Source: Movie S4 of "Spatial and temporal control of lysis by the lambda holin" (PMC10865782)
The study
The authors use time-lapse microscopy of single Escherichia coli cells to study the end of the phage lambda infection cycle. Lambda makes three kinds of lysis protein: a holin that acts on the inner membrane, an endolysin that degrades the peptidoglycan wall, and spanins that act on the outer membrane.

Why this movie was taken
It belongs to the EDTA experiments. According to the text, the cells are MG1655 lysogens carrying a lambda prophage with amber mutations in both spanin genes (Rz and Rz1), with holin and endolysin intact. The prophage was induced by heat. EDTA, which weakens the outer membrane by binding divalent cations, was added 42 min after induction; cells were shaken 5 min more and imaged at once at 37°C. This is phase contrast, with no fluorescent marker; one field with one cell is shown. The red number is the clock, 0 to 14, probably seconds (unit not printed). Scale bar 5 µm.

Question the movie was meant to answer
How do the shape and appearance of an induced, EDTA-treated cell without spanins change over time, and where on the cell do changes occur?

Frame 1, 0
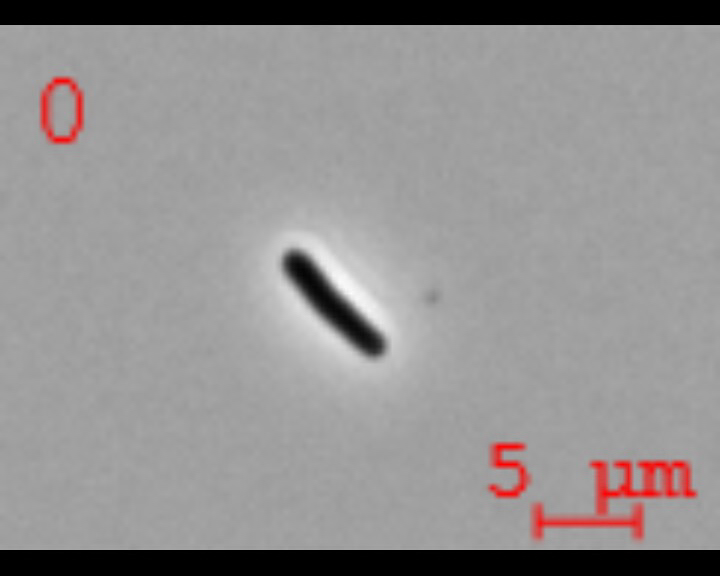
This induced lysogen is still an intact, turgid rod, held in shape by its three-layered envelope: inner membrane, thin peptidoglycan wall and outer membrane. The cell is about 6-7 µm long, slightly curved and smooth to both poles. Its uniformly phase-dark body shows that it still holds its dense cytoplasm, since phase contrast here reports mainly protein and solute mass.

From other work, lambda holin accumulates harmlessly in the inner membrane, then abruptly forms large holes at a set time. These holes collapse the membrane potential and let endolysin out of the cytoplasm to cut the peptidoglycan. Spanins, which link the inner and outer membranes, then disrupt the outer membrane, probably by fusing the two. Without spanins, cells under gentle conditions typically round up but stay enclosed, so the outer membrane can bear load by itself. Its strength depends partly on Mg2+ and Ca2+ bridging neighbouring lipopolysaccharides, and EDTA removes these ions.

The experiment therefore asks whether a chemically weakened outer membrane still holds once the wall is degraded, and where it gives way if not. About 47 min after induction, no bulge, rounding or loss of contrast is visible, so the wall still sets the shape. Holin has probably not yet triggered, although a single frame cannot exclude holes that have just opened.

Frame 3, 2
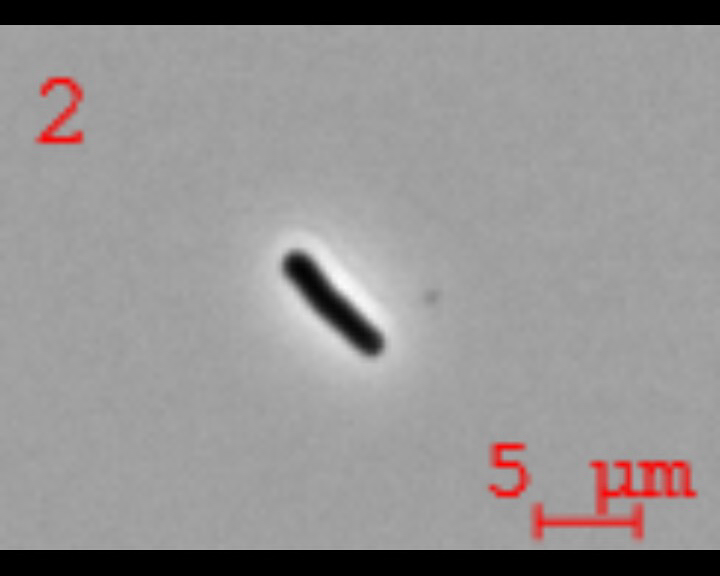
The rod is probably beginning to lose the wall's hold on its shape. By clock 2 the cell is about 3% shorter and slightly stouter, most noticeably at the poles, and its gentle curve has become a little more angular near midcell. The change is close to the resolution limit, and a small tilt or focus drift could mimic part of it, so it needs to grow in later frames to count as an event.

If real, it fits endolysin already cutting peptidoglycan. Turgor stretches a rod's sidewall about twice as hard around its girth as along its length, so a softened wall should widen first. The estimated surface area stays constant within 1%, and a cell that widens without adding surface has to shorten. Simple turgor loss would more likely shrink both dimensions. My earlier guess that holin had not triggered is therefore less secure.

The body stays evenly phase-dark, with no bulge or gap, so the cell has not visibly lost cytoplasm and the EDTA-weakened outer membrane shows no rupture.

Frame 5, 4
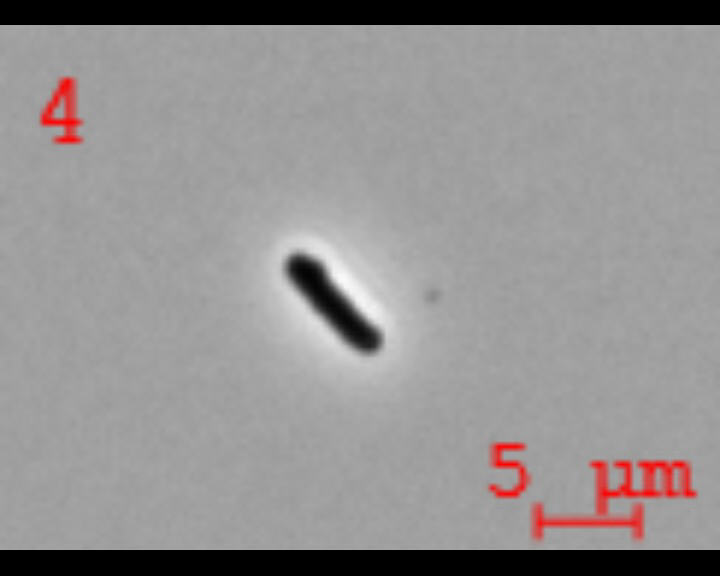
The wall has now given way locally: the cell pushes out a blunt bulge on one flank, just short of one pole, on the inner side of its original curve. The bulge was barely hinted at by clock 3 and is clear by clock 4, so the step took about one clock unit. The rod is also a little shorter, and its opposite flank is straighter.

Endolysin has probably cut enough peptidoglycan there for internal pressure to push the membranes outward, which implies that holin has already triggered. EDTA alone would not cut the wall, although the cell's own hydrolases could contribute. The site may be where cutting got ahead or where the EDTA-weakened outer membrane is softest; shape alone cannot separate these.

The bulge is as phase-dark as the body, so it holds dense cytoplasm and the envelope still contains it. The earlier, more even widening now looks like a minor prelude to this focal failure.

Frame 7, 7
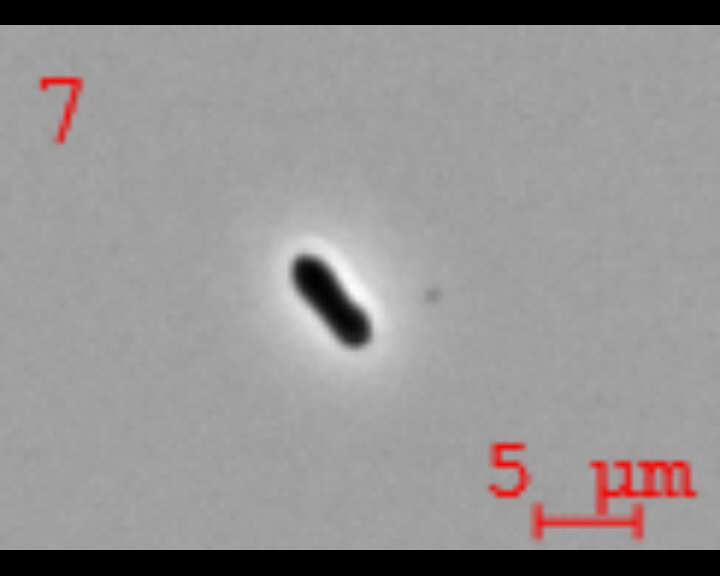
The cell is now losing its rod shape along most of its length, so wall failure is no longer confined to one spot. The first bulge has spread into a broad swelling of that half. The opposite end widens by clock 5, and by clock 7 it has a distinct shoulder on the same flank, leaving a shallow waist between two swollen ends. My earlier reading of a single focal failure was too narrow: the bulge was the first sign of widespread loosening.

The cell shortens from about 6 to just over 5 µm as it widens, so contents and envelope are probably being redistributed rather than lost. This fits endolysin spreading through the periplasm and cutting many sites, with the waist perhaps marking wall that still resists.

The body remains phase-dark, with no visible rupture. If holin has holed the inner membrane, the EDTA-weakened outer membrane is probably now the main barrier holding in the cytoplasm.

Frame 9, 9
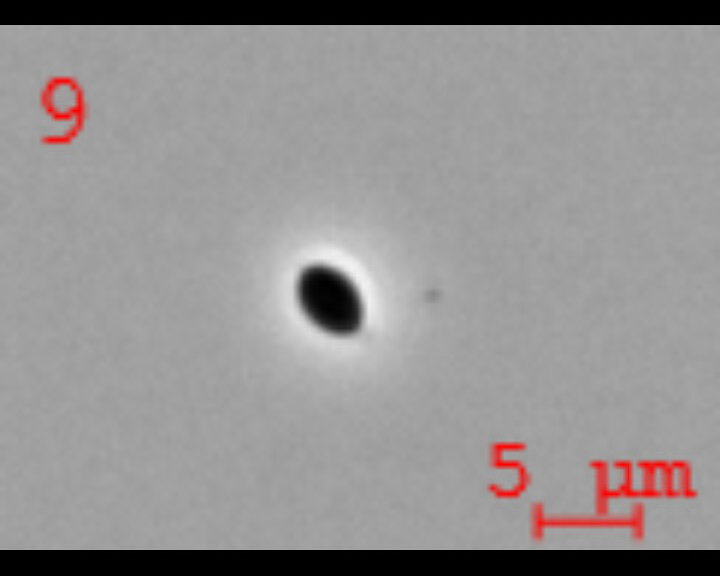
The cell has lost the rod-shaping hold of its wall and is rounding up. The waist between the two swollen ends disappears within one clock unit, leaving a smooth ellipse by clock 8 that is shorter and broader still by clock 9, about 3.7 by 2.4 µm. The wall I suggested was resisting at the waist therefore gave way quickly too.

These dimensions imply a nearly unchanged surface area around a volume about a third larger than at clock 7, if the cell is equally thick in depth. Probably water is entering while the existing membrane is rearranged toward a sphere, driven by residual osmotic pressure and membrane tension now that endolysin has cut much of the peptidoglycan.

The body remains densely phase-dark, so the EDTA-weakened outer membrane still holds most of the cytoplasm without spanins. However, from clock 8 a faint grey patch breaks the halo beside one pole, where the cell end stood at clock 7. It stays in place as the cell withdraws from it, which is more like a remnant of emptied envelope than a leak, but it is too faint to be sure.

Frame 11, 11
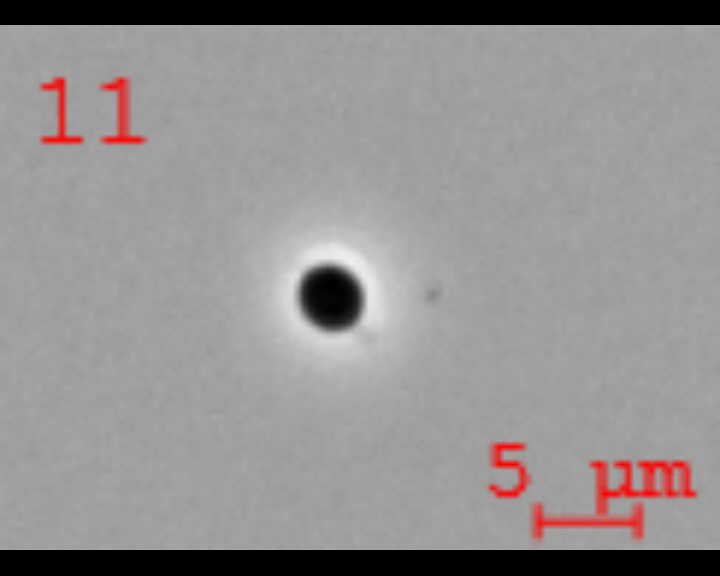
The cell has nearly completed its change from rod to sphere, so its peptidoglycan no longer imposes a strong long axis. It shortens and broadens steadily through clock 10, reaching about 3.2 by 2.8 µm at clock 11, still slightly oval. Even widespread cutting by endolysin need not have removed all the wall; it need only leave the remainder too disconnected to resist rounding.

If the cell is equally deep, its volume has risen by about a sixth since clock 9 and its surface area by about 8%. Probably water is entering, drawn by trapped macromolecules, while the envelope rounds. Lipid bilayers typically stretch only a few percent, so some spare envelope is probably being drawn in. Once near-spherical, the cell has little room to swell further without stretching its membranes, so the EDTA-weakened outer membrane is probably nearing its limit.

The body stays strongly phase-dark, arguing against major cytoplasmic loss. The faint grey patch persists at the same spot beside the withdrawn pole, again favouring an envelope remnant, though a slow leak is not excluded.

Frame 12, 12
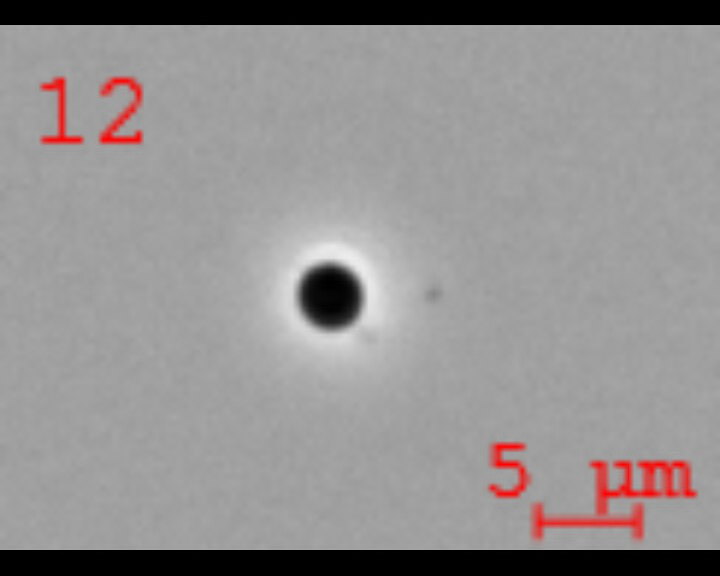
The cell has now become a sphere about 3 µm across, still closed by an envelope that no longer has a working wall to shape it. The last clear asymmetry evens out by clock 12, as the ratio of long to short axis falls from about 1.13 to 1.05. The estimated volume grows by only about 3%, within measurement error and about half the gain of the previous clock unit, so swelling has slowed. A single step cannot show whether it has stopped. A sphere encloses the most volume for its surface area, so any further water entry would now have to stretch the membranes or draw on spare envelope, and tension is probably rising.

The body is as phase-dark as before, so even without spanins and after EDTA, the outer membrane has outlasted the loss of rod shape, at least briefly. Phase contrast cannot show whether the holed inner membrane still lies against it.

The faint patch near the withdrawn pole remains small and does not spread as a plume. This slightly favours an envelope remnant or shed vesicle over a growing leak.

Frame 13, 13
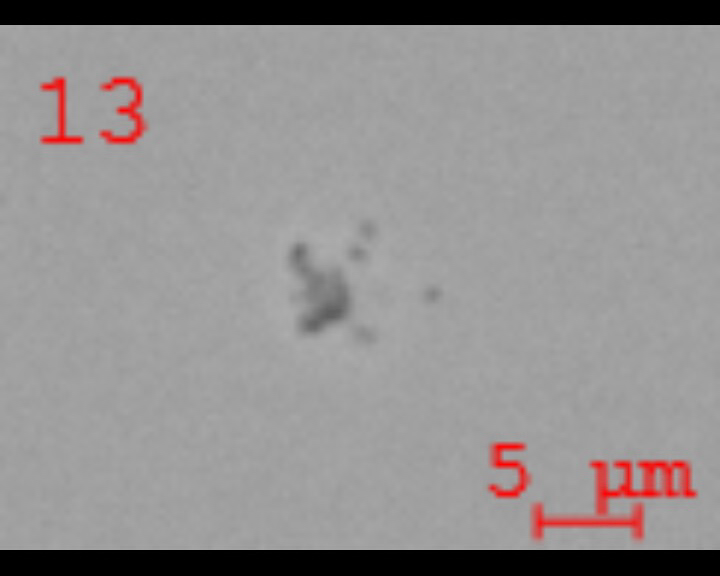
The cell has burst: within one clock unit its envelope fails and the dense cytoplasm escapes. The strongly phase-dark sphere and its halo are gone by clock 13, leaving a pale, ragged remnant about 4.5 µm long, probably collapsed membranes with some trapped material. One lobe of it reaches more than 1 µm beyond the sphere's outline, to where a pole of the original rod had lain. That lobe may be polar envelope left behind during rounding, or membrane thrown out by the burst. Two new small particles beside the ghost are probably resealed membrane vesicles; the separate speck farther out was there from the start and is not a product of lysis. No plume is visible, probably because released proteins dilute within a fraction of a second.

The abrupt failure soon after the cell became a sphere fits membrane tension exceeding what the EDTA-weakened outer membrane could bear once endolysin had removed the wall's support. In other E. coli, EDTA lowers outer-membrane stiffness by more than 60% (PMC13596451). Loss of Mg2+ and Ca2+ bridges thus probably substitutes for spanin action, though by weakening the membrane rather than fusing it. The movie has no untreated control, and the rupture site falls between frames.

The faint patch near the other former pole stays almost in place through the burst, further favouring a separate envelope remnant over a leak.

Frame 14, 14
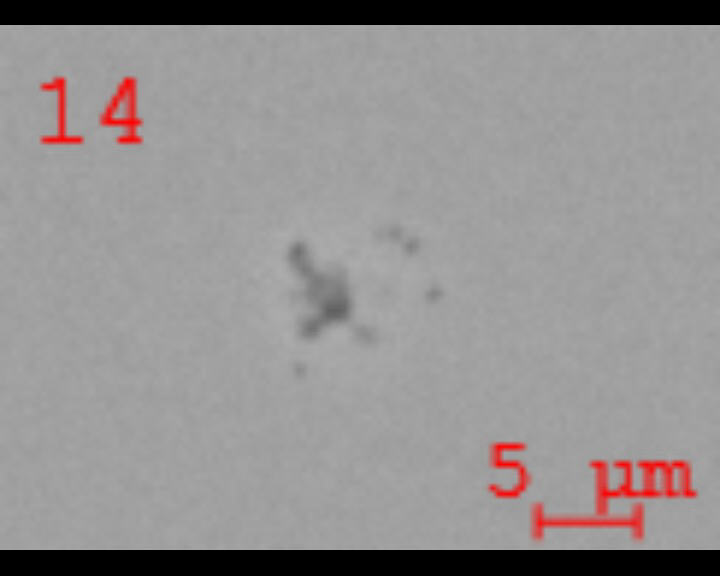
The burst is essentially over, and what remains is an envelope ghost that is settling, with no sign of resealing or recovering its contents. The ghost keeps its span of about 4.5 µm, its lobe toward a former pole and its pale contrast, so most cytoplasm had already escaped by clock 13. It loses only about 5% more of its darkness and refolds slightly, with the darkest material gathering into a more compact core, probably folded membrane with trapped cytoplasm or DNA.

The two small particles near the ghost, if matched by contrast, travel roughly 1.4 and 2.7 µm. Brownian motion alone could move free submicron vesicles that far if one clock unit is a second, although both move in nearly the same direction, so some residual flow may contribute. A new speck appears on another side, either shed or drifted into focus. The faint fragment beside the ghost, at the other former pole, barely moves, so it is probably stuck to the surface or tethered.

In this cell, then, wall failure began as a focal bulge, but the cell rounded up fully before its EDTA-weakened outer membrane burst without spanins.

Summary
Lambda lysis breaches the inner membrane, wall and outer membrane in turn. Holin normally holes the inner membrane and frees endolysin to cut peptidoglycan, then spanins disrupt the outer membrane. This induced cell lacks spanins, and EDTA had probably weakened its outer membrane by removing the ions that bridge lipopolysaccharides.

The cell began as a turgid rod about 6-7 µm long (clock 0) and became slightly shorter and stouter by 2. By 4 it bulged on one flank near a pole, probably where endolysin had locally opened the wall. The other end swelled by 7, leaving a waist that vanished by 8. The cell was an ellipse at 9, near-spherical at 11 and a sphere about 3 µm across at 12, still phase-dark. Between 12 and 13 it burst, leaving a pale ghost that had refolded slightly by 14. Wall loss alone therefore did not lyse this cell at once; its outer envelope held for several clock units, then failed abruptly.

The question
The movie answers this partly. For this cell, the course is clear: rod, subpolar bulge, widespread swelling, ellipse, sphere, then sudden burst. Clocks 0, 4, 7, 9, 12 and 13 show the steps. The first obvious deformation lies on one flank near a pole (4), the second toward the opposite end (5-7), and rounding then involves the whole cell. The body stays phase-dark until the burst, so most cytoplasm is lost within one clock unit.

The rupture site falls between 12 and 13 and cannot be placed. This movie shows one cell, with no untreated control and no marker, and its time unit is unprinted. A companion movie labelled blocked lysis shows a cell that swells near one end, rounds to a sphere by clock 15 and is still closed and dark at 20. Spanin-defective cells are known to end as spheres bounded by an intact outer membrane (PMC5295617). Together these support, but do not prove, that EDTA weakening replaces spanin action. Other cells in the paper's EDTA movie bulge at the ends and empty while still largely rod-shaped, so rounding up first is not the only course.

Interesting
1. The cell swells before bursting. Assuming a round cross-section, volume roughly doubles and surface area rises 10-20% between 0 and 12. The area stays nearly constant until 8, while rod turns to ellipse, and nearly all the gain comes later. Membranes stretch only a few percent, so spare envelope may be drawn in, or the cell may be flattened. The blocked-lysis cell swells at least as much without bursting. Confidence is moderate for the swelling, low for its source. Labelled membranes in 3D and added external osmolyte would test this.

2. Swelling slows steadily from 8 to 12, and the cell bursts within one clock unit of becoming a sphere. This suggests a tension threshold, although slow EDTA damage could set the timing instead. Confidence is moderate for the slowing, low for the cause. Faster imaging across EDTA, Mg2+ and osmolyte levels would separate these.

3. Remnants lie near both former poles: a faint fixed patch at one from clock 8, and a ghost lobe at the other from 13, beyond the sphere's outline. Polar envelope may have stayed stiff or stuck to the surface while the body rounded up; chance folding could also explain the lobe. Confidence is low to moderate. Polar, outer-membrane and peptidoglycan labels in many cells would test it.

